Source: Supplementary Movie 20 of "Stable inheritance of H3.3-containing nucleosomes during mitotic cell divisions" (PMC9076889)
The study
The authors tag histones H3.1 and H3.3 with SNAP in mouse embryonic stem cells, label the existing protein with a fluorescent dye, wash the dye out and follow the labelled ("parental") histone in single living cells. They compare wild-type cells with cells mutated in replication proteins or histone chaperones.

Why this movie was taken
It is the Pola1-2A case, a mutation in the histone-binding motif of Pola1, the catalytic subunit of DNA polymerase alpha-primase. Right panel, magenta: H3.3-SNAP labelled with 647-SiR for 30 min, at least 4 h before imaging; H3.3 made after labelling is not seen. Left panel, green: mAG-geminin, a cell cycle reporter that is high in S and G2 and low in late mitosis and G1. The panels appear to show the same field. Spinning-disk maximum projections (3 µm steps, 21 µm depth), taken every 20 min for up to 16 h; the file has 43 frames and no printed clock. Scale bar 10 µm.

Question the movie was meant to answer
What happens to the amount and distribution of labelled H3.3 in Pola1-2A cells over the cell cycle, as staged by geminin?

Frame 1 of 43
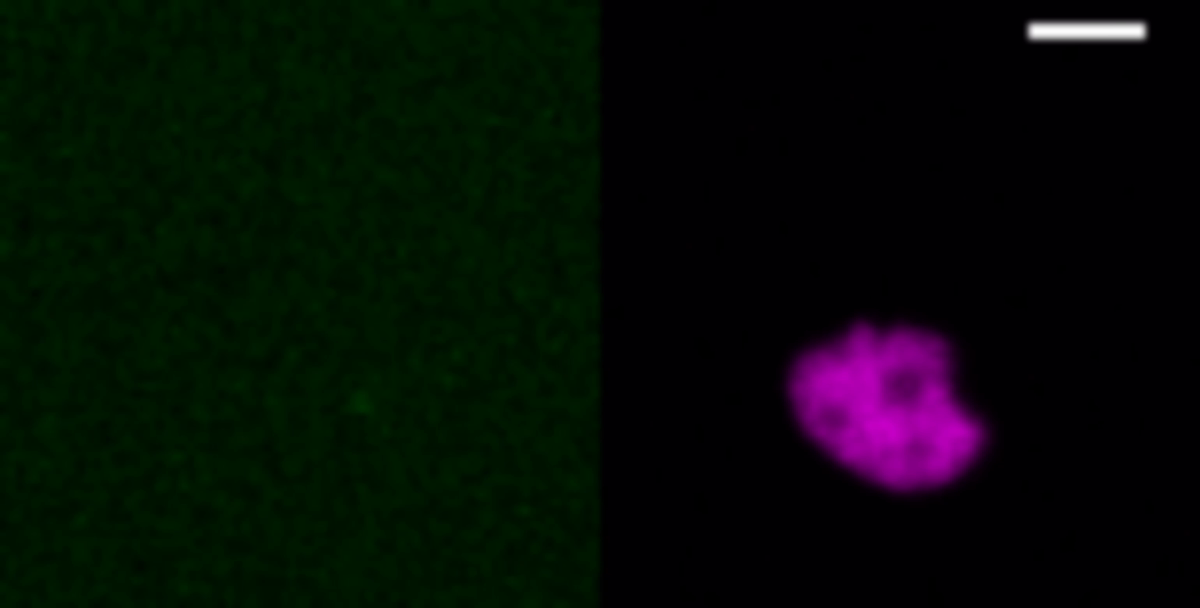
This mouse embryonic stem cell is in interphase, most likely G1, and carries a fixed cohort of old H3.3 in its chromatin. The geminin reporter, an APC/C target, is not detectable above background where the nucleus lies, while labelled H3.3 fills an uncondensed, indented nucleus about 18 by 14 µm. Staging is approximate, because endogenous geminin can persist through G1 in mouse embryonic stem cells [PMC3083515]. The darker holes are probably nucleoli, where there is little labelled chromatin, and the H3.3 around them is broad and finely uneven.

H3.3 is normally deposited throughout the cell cycle, by HIRA and by DAXX-ATRX, and can be exchanged during transcription. At replication forks, nucleosomes are disrupted and their parental H3-H4 is passed to both daughter strands. Pola1, as part of polymerase alpha-primase, primes both strands, repeatedly on the lagging strand, and binds histones through the motif mutated here; in yeast and mouse embryonic stem cells this motif helps parental histones reach the lagging strand [PMC12839341].

Because the dye was washed out at least 4 h ago, the labelled pool can only be kept, moved, diluted by division or lost. The test is whether this cell holds its H3.3 steady in G1, and what happens once geminin rises and forks start moving. A single frame gives only the starting level, and bleaching could also lower it later.

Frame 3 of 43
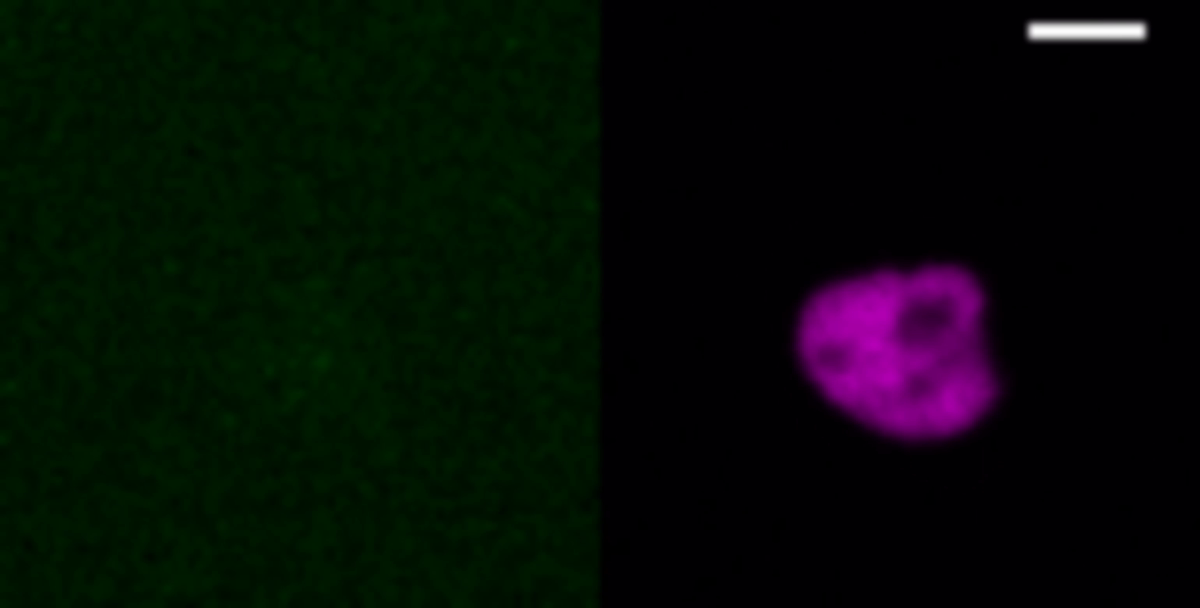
The cell is probably reaching the G1/S boundary, and its old H3.3 stays bound in chromatin while the nucleus enlarges and reorganises. The geminin reporter is already starting to accumulate: after 20 minutes a trace separates from background over the nucleus, and by 40 minutes it is faint but clear of the noise. APC/C-Cdh1 is therefore probably beginning to shut off, although no fork is seen and early geminin alone does not prove that replication has begun.

Over about 40 minutes the nucleus shifts by roughly 5 µm and rounds out, its deep indentation becoming shallower. That is probably growth plus cytoskeletal pushing on a soft stem cell nucleus, although rotation could also alter the outline. The largest H3.3-poor hole widens and darkens, as expected if nucleoli grow or fuse as ribosome production builds; in a maximum projection, a turned nucleus could look similar.

The labelled H3.3 is about a tenth dimmer per area, but the nucleus covers over a tenth more area and the summed signal does not fall. Spreading of the same pool through a fuller nucleus explains this without histone loss. This interval is a baseline at the edge of replication and does not yet test the Pola1 mutation.

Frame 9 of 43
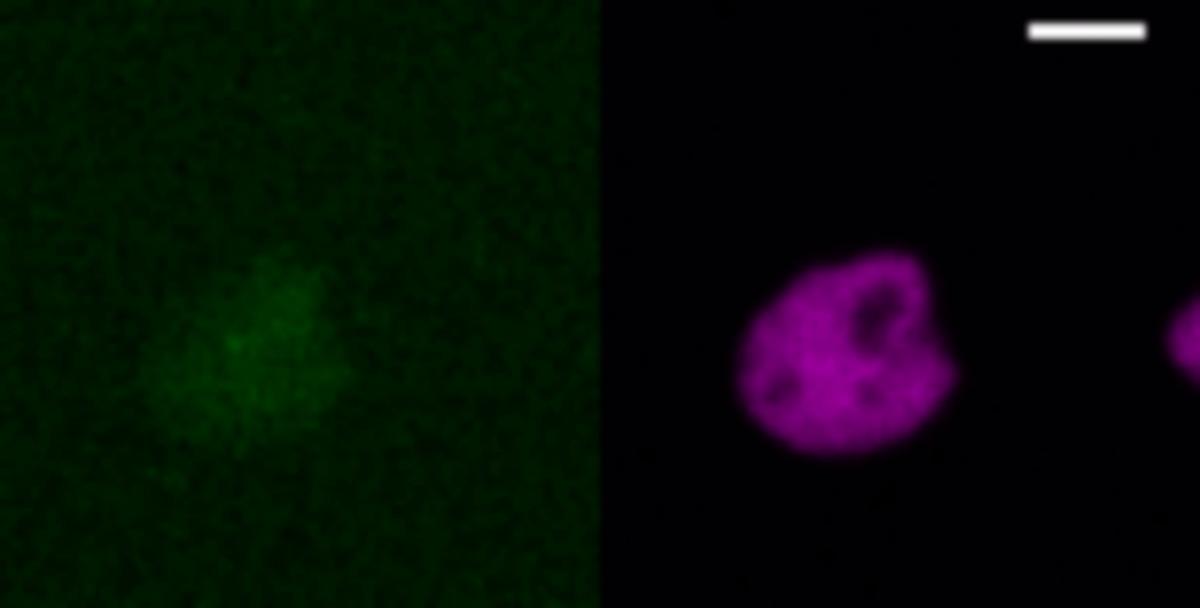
The cell is entering S phase: the geminin reporter rises about fourfold per area and now clearly fills the nucleus, though still dimly. This probably means that rising CDK activity and Emi1 hold APC/C-Cdh1 off, so geminin survives and can block Cdt1 from relicensing fired origins. The mark is approximate: in mouse embryonic stem cells, Emi1 already restrains APC/C-Cdh1 and endogenous geminin persists during G1 [PMC3083515], and the forks themselves are not seen.

The nucleus enlarges over these 2 hours, from about 19 by 15 µm to 20 by 16.5 µm, as expected from growth and early DNA synthesis, although flattening could contribute. Old H3.3 becomes about a tenth dimmer per area, but its summed signal is steady to slightly higher and no patch empties. Dilution through a larger nucleus is therefore enough, so early S phase brings no detectable loss in this Pola1 mutant. Strand bias would be invisible here, because sister chromatids lie together.

The same three probable nucleoli remain separate. The largest hole first widens to nearly twice its area, stays wide for about an hour, then shrinks back to near its starting size. Turning or flattening fits this better than steady growth or fusion. A second labelled nucleus moves into view beside this one.

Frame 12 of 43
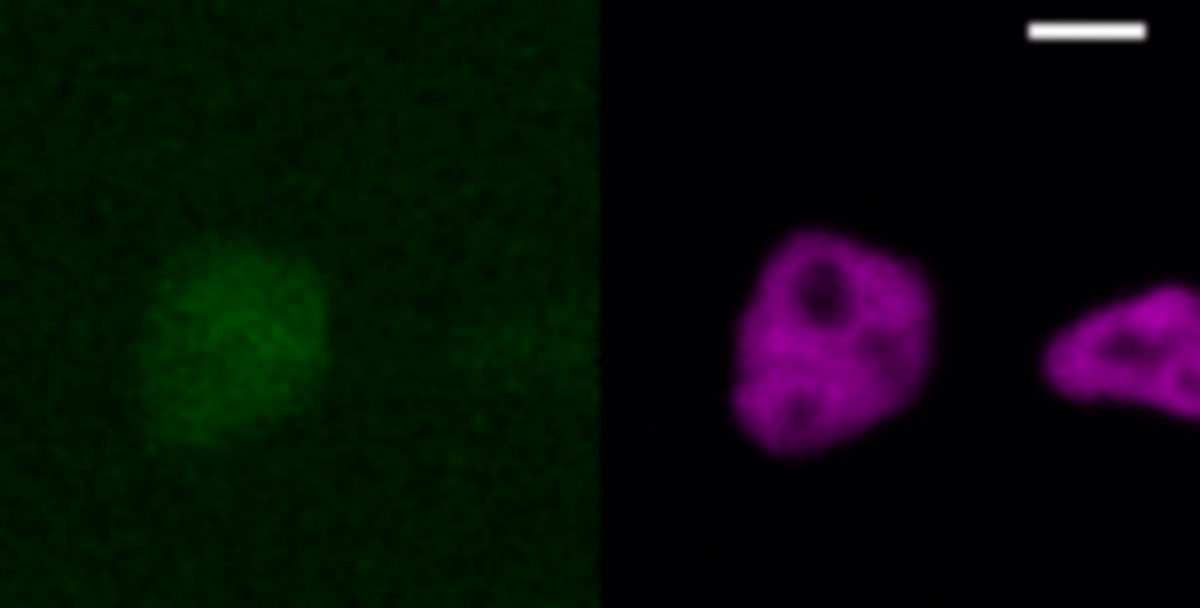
The cell is moving further into S phase: geminin keeps accumulating over this hour and fills the nucleus more evenly, as expected while APC/C-Cdh1 stays off and synthesis outpaces degradation. The neighbouring nucleus carries old H3.3 at a similar or slightly higher level per area but shows only a faint geminin haze, so it is probably at an earlier stage, perhaps just entering S phase.

Old H3.3 in the first nucleus stays spread through the chromatin with little change in level. The projected nucleus is also about the same size, so its earlier enlargement has paused. Replication, if under way as geminin suggests, is not stripping this pool quickly in the Pola1 mutant, though slow loss or strand bias would not show.

The three probable nucleoli shift together around the nucleus, which supports rotation, and the protruding lobe smooths out. Cytoskeletal forces and crawling are likely drivers; the neighbour's tapered nucleus also migrates closer.

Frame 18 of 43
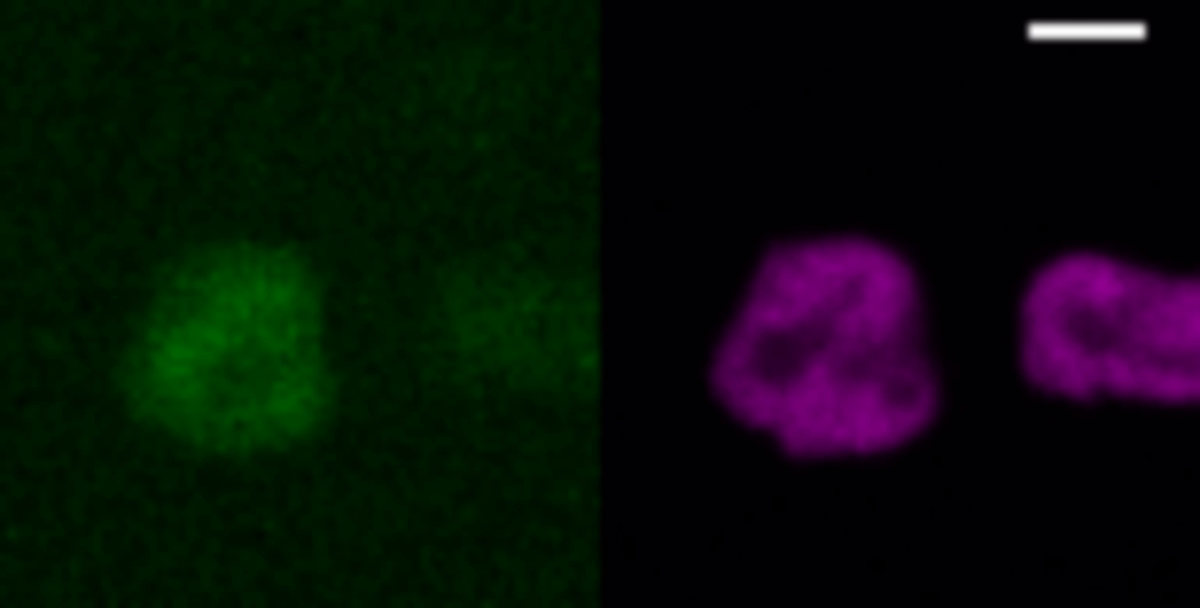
The first cell is progressing through S phase, perhaps toward late S or G2. Over these 2 hours its geminin keeps climbing, as expected while APC/C-Cdh1 stays off. The neighbour now follows: its nuclear geminin rises from a trace to a dim but definite signal, supporting early S phase. It takes roughly two and a half to three and a half hours longer to reach the levels the first cell passed, though a slower rate of accumulation could stretch that lag.

Old H3.3 becomes about 12% dimmer per area in the first nucleus, but the nucleus covers about a tenth more area and its summed signal falls only about 4%, so most of this is spreading. No region empties. The neighbour dims at least as much per area despite its lower geminin, so bleaching, reshaping or a shared slow turnover is more likely than a sudden replication-linked loss in this Pola1 mutant.

The first nucleus continues turning by roughly another quarter, most sharply about midway. The large and small H3.3-poor holes swing around together, which strengthens the case for rotation, probably driven by cytoskeletal forces. Its outline changes as it turns, but its chromatin shows no mitotic condensation. The neighbour's tapered end becomes blunt and wider, consistent with nuclear reshaping as the cell moves.

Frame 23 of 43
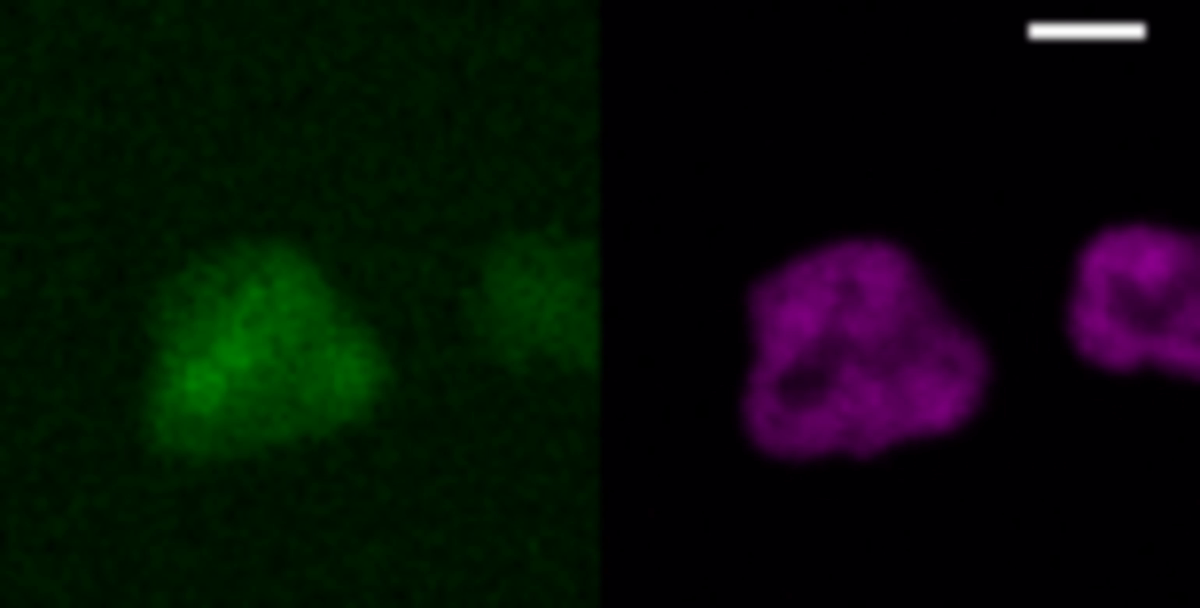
The first cell is probably in late S or G2: its geminin keeps rising, by about a quarter over these 100 minutes, and no chromatin condensation marks entry into mitosis. The neighbour's geminin becomes clearer too, so it is moving further into S phase behind the first cell.

In the first cell, geminin has favoured the largest H3.3-poor hole since the signal first became clear, and the contrast now strengthens to about one and a half times the level over comparably deep chromatin. A weaker patch lies in the side lobe, where a small hole lay. The reporter probably spreads into or is retained in these nucleolus-like, chromatin-poor regions, so its patchiness need not reflect replication sites.

That lobe pushes out over the first 40 minutes behind a sharp notch, which then fills to leave a broader, roughly triangular nucleus; cytoskeletal pressure is a likely cause. Old H3.3 dims by a similar fraction, under a tenth per area, here and in the neighbour. In the first nucleus the projected area grows almost as much, and the summed signal falls only about 3–4%. Spreading could explain most of this; bleaching or slow loss in the Pola1 mutant could explain the rest. No region empties, so any loss is gradual.

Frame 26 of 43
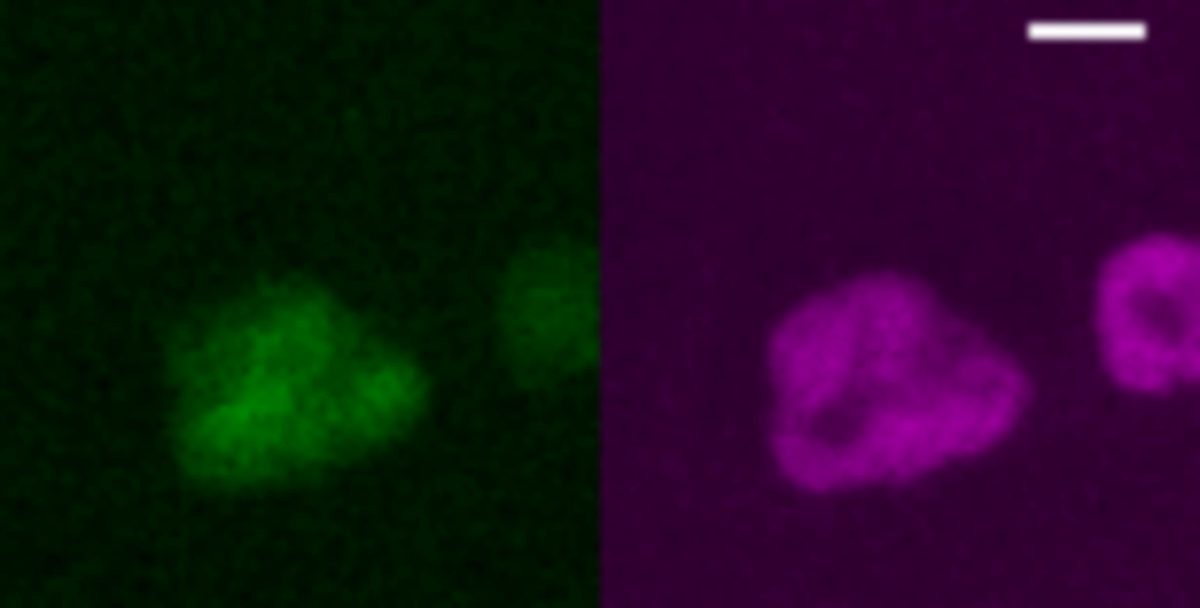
The first cell remains in late S or G2 over this hour: its geminin rises by roughly an eighth, mostly in the first 40 minutes, so APC/C has not begun destroying it, and its chromatin shows no mitotic condensation. The neighbour's geminin is still dimmer, in keeping with its later S-phase entry.

Old H3.3 seems to jump in both nuclei at the last time point, but the cell-free background rises by the same amount. An offset in that image explains this better than histone gain, because the washed-out dye leaves no source of new label. Above that raised background, both nuclei stay on their earlier course, steady to slightly dimmer, so no abrupt loss accompanies high geminin in this Pola1 mutant.

The first nucleus stretches from about 22 to 23.5 µm as its side lobe tapers, probably under cytoskeletal pulling or pressure. Geminin remains concentrated around the largest H3.3-poor hole and brightens in the lobe, where a small hole is briefly clear. This supports a link with nucleolus-like regions, though nuclear thickness could contribute.

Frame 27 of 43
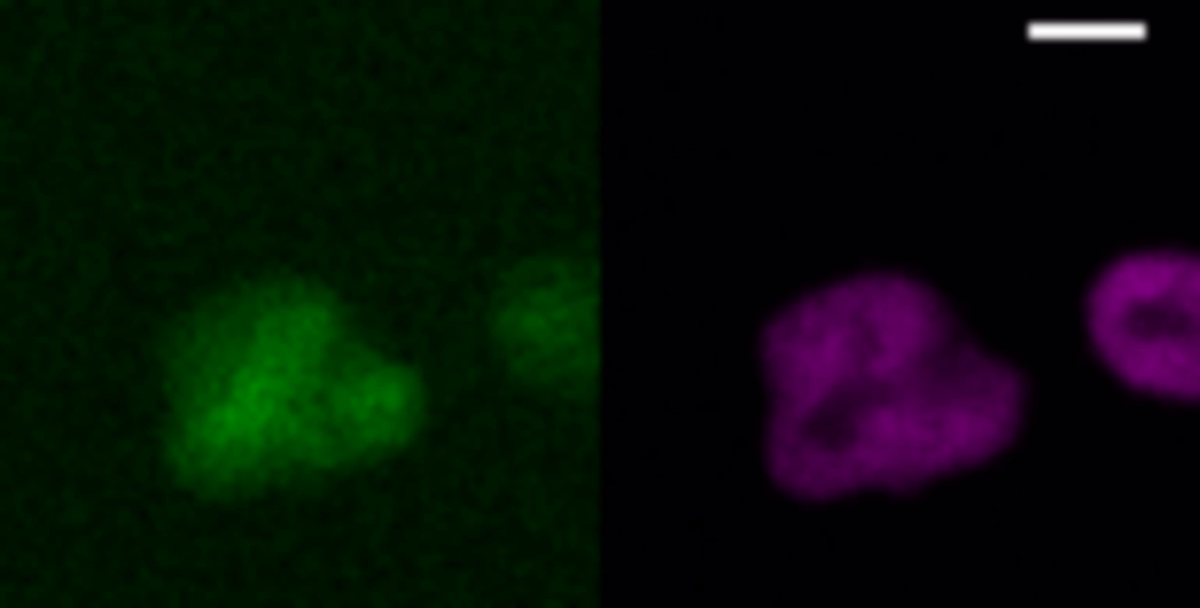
The first cell remains in late S or G2 over these 20 minutes: geminin stays high and nuclear, so APC/C has not begun to destroy it, and the chromatin shows no mitotic condensation. The neighbour's geminin is still lower and shows no clear rise beyond noise.

Labelled H3.3 falls back in both nuclei, but the cell-free background falls with it. This supports the earlier reading that the preceding jump was an image offset, so neither the gain nor this drop reflects histone exchange. With the offset gone, old H3.3 still fills both nuclei and is excluded mainly from the nucleolus-like holes. The first nucleus is dimmer per area than its neighbour, which fits its larger projected area but leaves slow replication-linked loss in this Pola1 mutant possible.

The side lobe of the first nucleus becomes blunter and a notch behind it reopens, probably because cytoskeletal forces keep deforming a soft nucleus. The space between the two nuclei stays about 5 µm wide, so this is a change of shape rather than an approach.

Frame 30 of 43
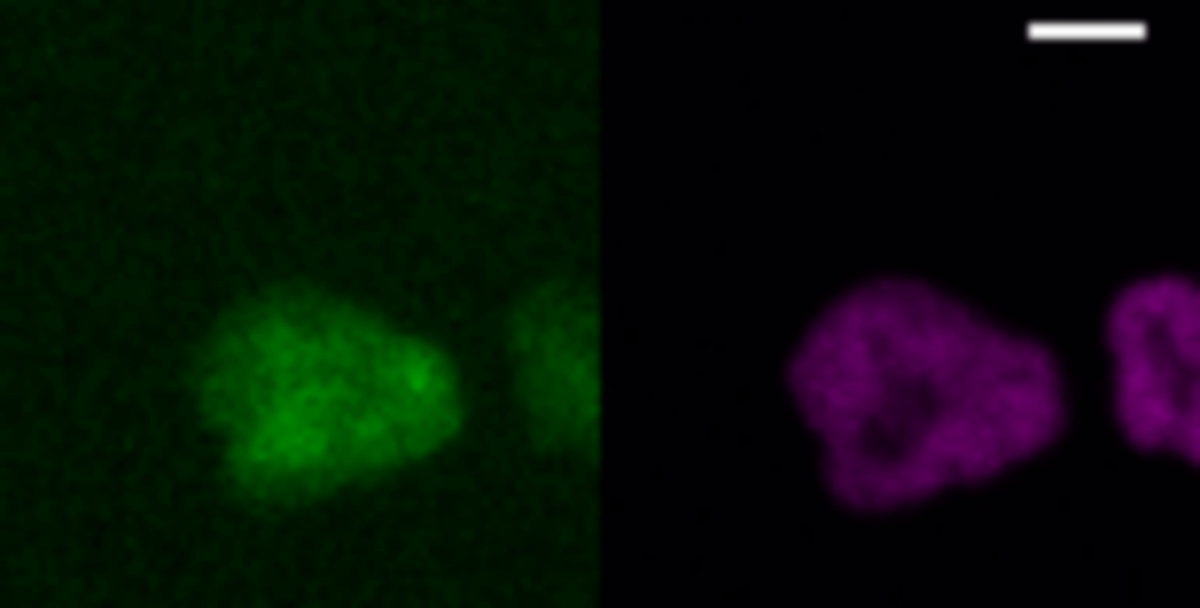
The first cell is still in late S or G2 an hour later: its geminin rises by about a sixth, mostly in the first 40 minutes, so APC/C remains off. Its H3.3-labelled chromatin looks somewhat more finely grained at the end, but the neighbour, with much lower geminin, does too. A focus change or patchier chromatin could explain that, so I do not read it as mitotic condensation.

Old H3.3 becomes slightly dimmer per area in both nuclei but fills them apart from the holes. The shared drop again favours bleaching or slow turnover over loss tied to replication in this Pola1 mutant.

The first nucleus moves about 4 µm toward its neighbour and lengthens slightly; the notch behind its lobe fills within 20 minutes while another deepens on the opposite flank. Cell crawling and cytoskeletal force probably drive this. Its largest H3.3-poor hole broadens, by fusion or turning. Geminin peaks near this hole until the last time point, then becomes more even with a bright lobe tip, which weakens the nucleolar link.

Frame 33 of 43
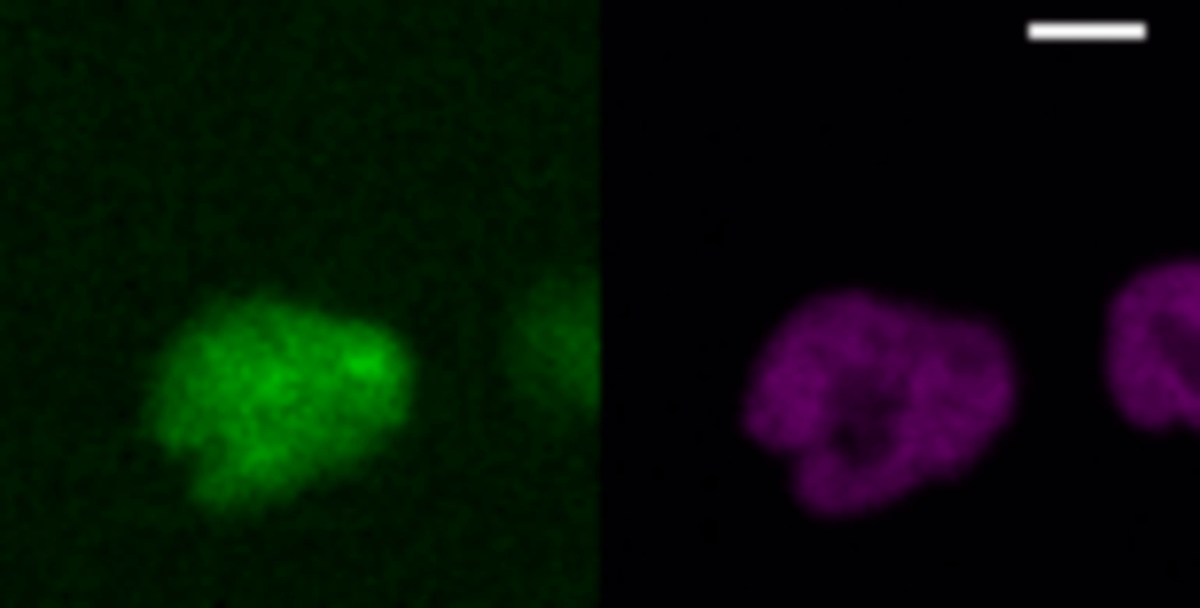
The first cell remains in late S or G2 an hour later and still gathers geminin: its signal is flat for 20 minutes, then climbs to about 30% above the starting level over the last 40 minutes. The neighbour's geminin does not rise with it and looks slightly weaker, though much of that nucleus is out of view. A shared brightness shift is therefore unlikely, and APC/C probably remains off in the first cell. Its chromatin shows no mitotic condensation.

Old H3.3 in the first nucleus is almost unchanged per area, with a fall of about 3% in the summed signal; the neighbour's visible part dims more. The label stays spread through the chromatin, so this interval again gives no sign of abrupt loss in the Pola1 mutant; bleaching or slow turnover suffices.

The first nucleus edges slightly closer, then retreats about 4–5 µm, while a notch cuts into the flank opposite its lobe, probably under cytoskeletal pressure as the cell moves. Geminin concentrates in the lobe where H3.3 is slightly sparse, while its excess at the largest hole almost disappears, so the nucleolar link remains uncertain.

